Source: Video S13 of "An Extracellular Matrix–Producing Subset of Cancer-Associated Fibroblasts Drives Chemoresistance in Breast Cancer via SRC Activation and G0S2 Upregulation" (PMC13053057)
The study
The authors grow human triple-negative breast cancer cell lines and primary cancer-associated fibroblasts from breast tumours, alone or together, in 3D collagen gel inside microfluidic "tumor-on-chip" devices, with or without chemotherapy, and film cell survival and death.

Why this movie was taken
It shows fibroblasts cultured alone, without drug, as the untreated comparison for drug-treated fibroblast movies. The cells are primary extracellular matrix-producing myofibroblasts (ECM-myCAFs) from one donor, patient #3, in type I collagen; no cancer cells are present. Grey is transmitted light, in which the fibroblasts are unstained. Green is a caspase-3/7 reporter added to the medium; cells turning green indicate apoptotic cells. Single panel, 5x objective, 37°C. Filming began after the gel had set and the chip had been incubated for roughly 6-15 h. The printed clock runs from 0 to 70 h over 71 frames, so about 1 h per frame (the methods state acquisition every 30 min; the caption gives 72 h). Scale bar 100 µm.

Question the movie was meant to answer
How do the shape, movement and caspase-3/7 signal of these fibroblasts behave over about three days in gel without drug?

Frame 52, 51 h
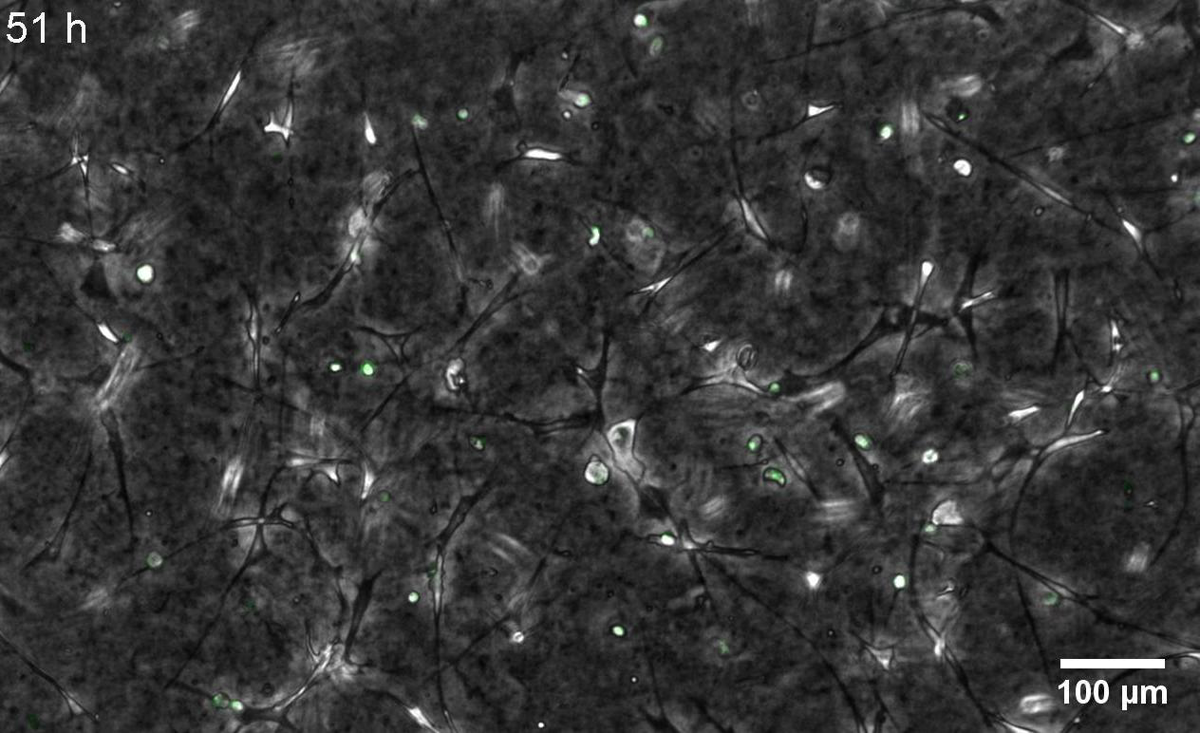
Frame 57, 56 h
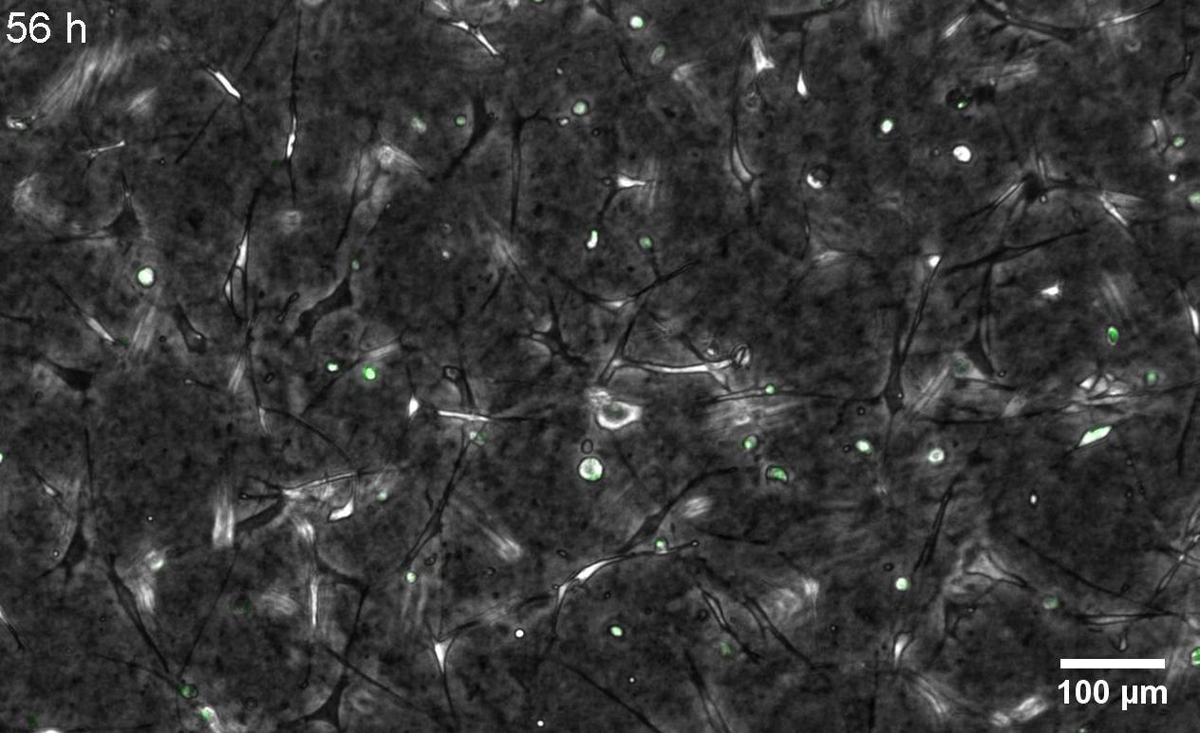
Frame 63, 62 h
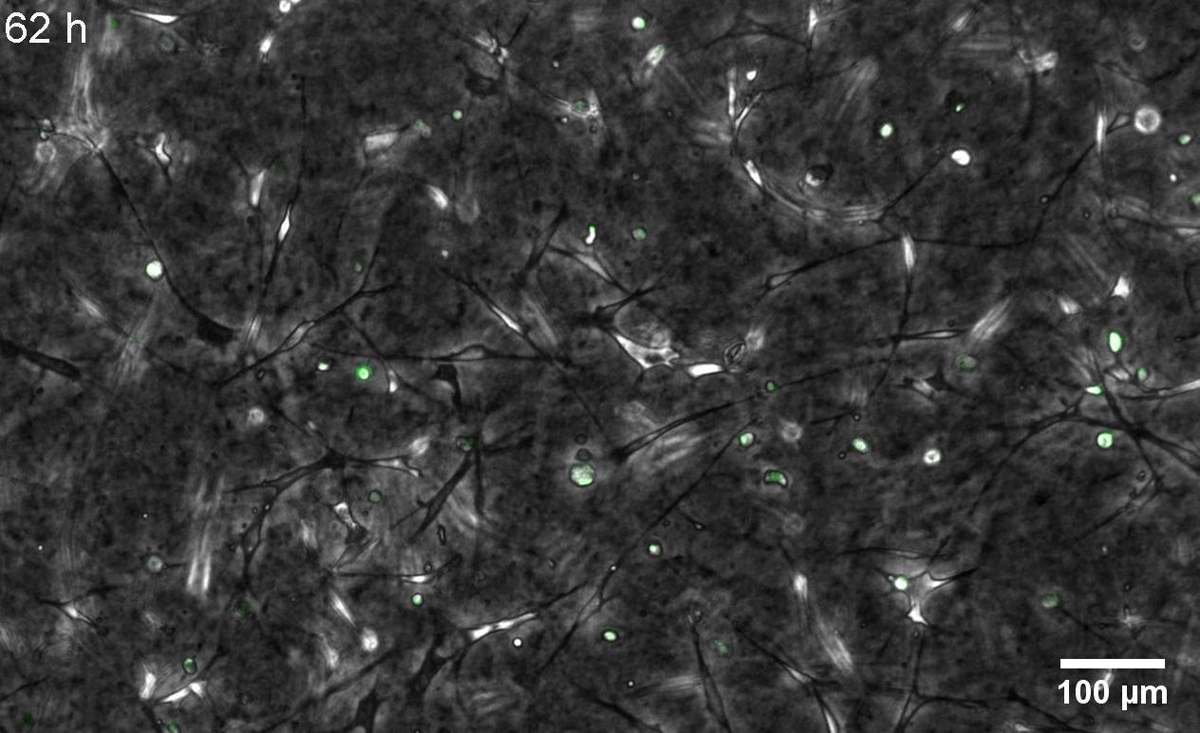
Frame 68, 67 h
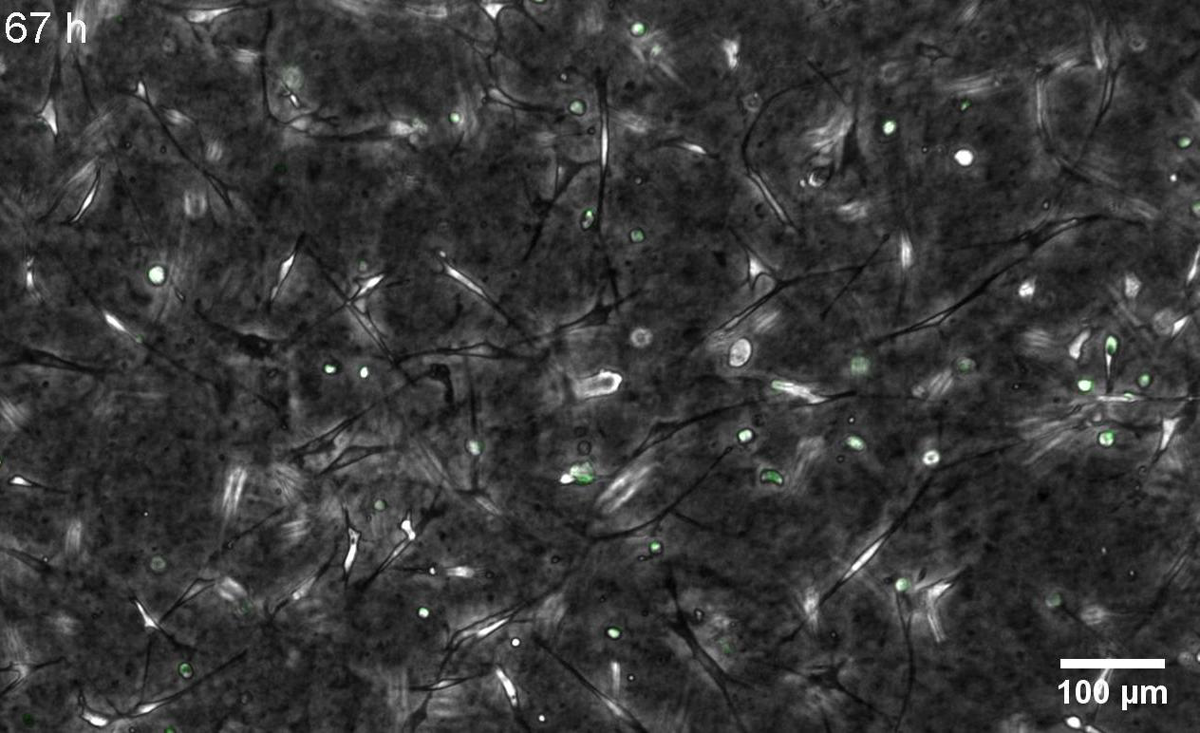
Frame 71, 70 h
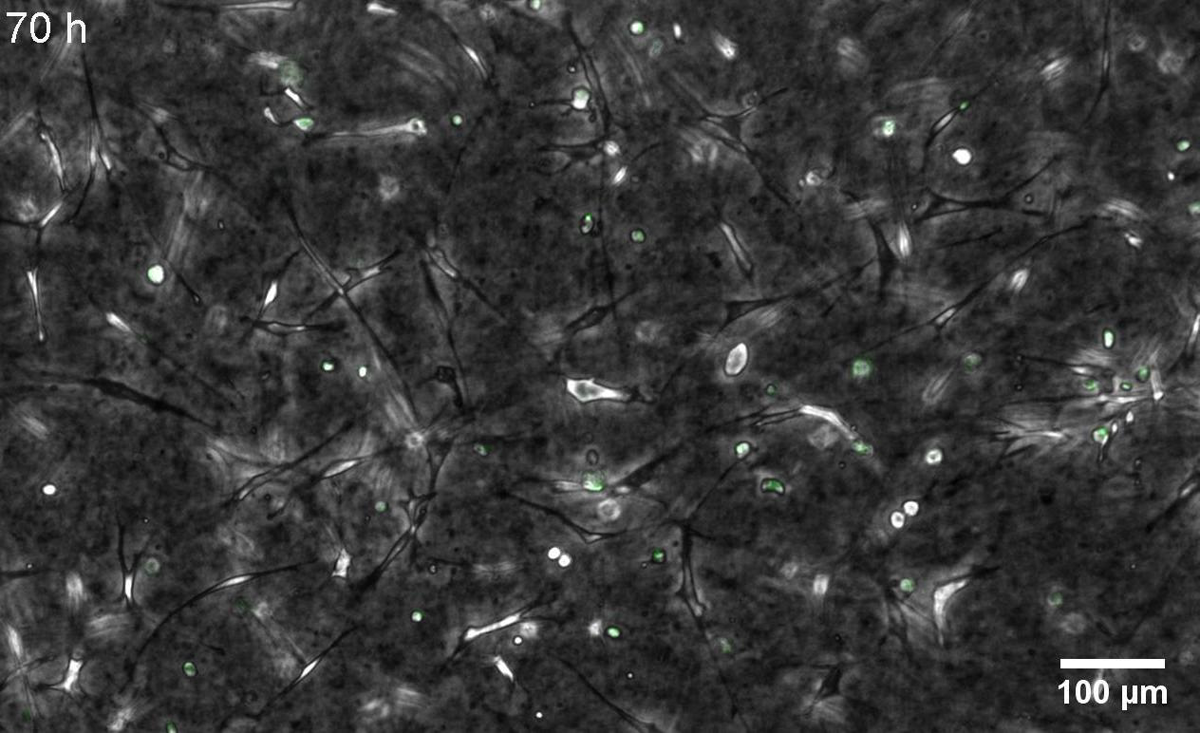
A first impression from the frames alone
Deaths accumulate as a local cluster, and radiating streaks then form around it. Seen: at 54-56 h this patch holds about two caspase-3/7-positive cells. By 64-70 h roughly six or more positive bodies lie within about 100 µm of each other, while most of the field gains few new ones. By 67-70 h fibrous or process-like streaks radiate from the group. Established: apoptotic cells can release signals that kill, attract or stimulate neighbours. Inference: death may spread locally, or one stressed cluster may die together, while survivors converge on it or pull collagen toward it. The notes call death scattered, and this cluster is an exception. One cell breaking into several positive fragments could mimic part of it.

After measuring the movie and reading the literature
Late knot of fibroblast deaths, not clearly beyond chance
Three, perhaps four, fibroblasts die close together late in one film, but whole-film tests do not separate this from chance, a fifth body there was dead from the start, and the radiating streaks also occurred at that spot before the deaths.

First, the limits. There is one such group in one untreated fibroblast-only movie, no nuclear label and no collagen image; and the whole-film scan finds a planted outbreak of four deaths only 25% of the time. Cause is untested.

The first reader saw deaths gather near the right edge after 54 h and streaks radiate from them. The gathering is real but smaller than described. At 68 h five green bodies lie within 95 µm. One was green from 1 h. Three appear at 53, 54 and 61 h, each where a bright live cell stood one frame earlier, so they are separate cells. The fifth, at 66 h, is small and faint and may be a fragment. Over the same hours three clean onsets appear elsewhere, with another two at the frame edge.

Does death spread? Shuffling onset times, pairs of deaths in this movie are not significantly closer than expected. The space-time scan picks this patch as strongest, four deaths against 0.58 expected, but shuffles do as well 18-31% of the time; without the doubtful fifth body another site wins. Looking only at late hours gives p = 0.005, weakening to 0.042 without that body and 0.11 when edge onsets are also added; that window was chosen because the group was there. 

The streaks are not a new structure. Live processes crossed this spot at 43-49 h. Radial alignment was high at 0-9 h (95th percentile), fell to about zero at 35-41 h, rose at 61-65 h (96th) and was 88th at 66-70 h. The 61-65 h rise follows the deaths and counts for the reader, as does the peak in bright live-cell area at 66-70 h. Yet over 45 deaths live-cell area does not rise afterwards, and corpses show no common inward movement. The streaks look like out-of-focus spindle bodies, an inference.

Three drug-treated fibroblast-only movies have largest groups of four, seven and three, none beyond chance. The same donor with doxorubicin shows a weak pair excess, unstable to fragment merging.

The source paper counts fibroblast deaths per 10 h and does not map them; its Fig. 4 maps fibroblast distance to cancer cells only. The earlier chip study found no influence of untreated cancer-cell death on neighbours, but one with drug or T cells. Chance in a much-crossed patch is the best reading, at about 75%. Replicate untreated fields with a nuclear label would decide it.

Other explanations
1. Death spreading between neighbours (about 8%). For: 3 of 3 certain new deaths within 8 h and 50-95 µm. Against: no significant pair excess in S13; A and C turn green one frame apart at 95 µm, which fits separate or shared timing better than a relay. No signal was measured.
2. Shared local stress kills a small group (about 12%). For: near-simultaneous A and C. Against: live-cell area increases in the patch. Not separable from chance with one event.
3. Fragments of one or two cells explain the whole group (about 3%). Against: separate live precursors for A, C and D. Plausible for E; no nuclear label.
4. Survivors drawn to corpses or pulling collagen (separate from the cause of the deaths; about 10%). For: live area at 100th percentile at 66-70 h, radial index up at 61-65 h, a spindle lying against A. Against: no average rise over 45 deaths; corpses show no common inward movement at 62-70 h (A -9, B -2, C +8, D -7 px toward centre; field median speed 6 px), though A moved 11 px inward at 62-66 h and C 10 px at 66-70 h. Matrix cannot be told from cells without collagen imaging.
5. Imaging artefact (about 2%). No repeated frames; shifts up to about 12 px cannot make new green bodies, but focus changes could alter streaks.

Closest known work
PMC8034728 (opened), nearest: overlapping authors, same chip approach. Its space-time 'potential of death induction' is low and stable for untreated cancer cells and rises with doxorubicin or T cells. Same: question, reporter type, time-lapse. Different: cancer cells, not fibroblasts, and another statistic, which I did not compute. Left as new here: only that no spread was detected in one untreated fibroblast movie.
PMC3779319 (opened): apoptotic cells induce apoptosis through TNF in fly wing disc and mouse hair follicle; different tissue and strong death.
PMC5712531 (abstract only): fibroblasts can engulf apoptotic cells; engulfment not shown here.
PMC6702460 (abstract only): fibroblast contraction of collagen.

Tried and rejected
First lists merged bodies within 25 px, removing true near pairs; repeated at 12 px with hand checking. A mobile green clump at lower left made false onsets and was excluded after 24 h. The first star control was misplaced; at (515,385) the visible star scores about 0.32, no higher than this patch at 0-9 h, so the index is a weak detector of real stars. An earlier draft said no other movie had a comparable group; S14 has a group of four and S15 seven, none beyond chance. The rise in live area was measured at a place chosen by eye, so its percentile is not a test. Not possible with these data: nuclear label, collagen imaging, repeat untreated fields.

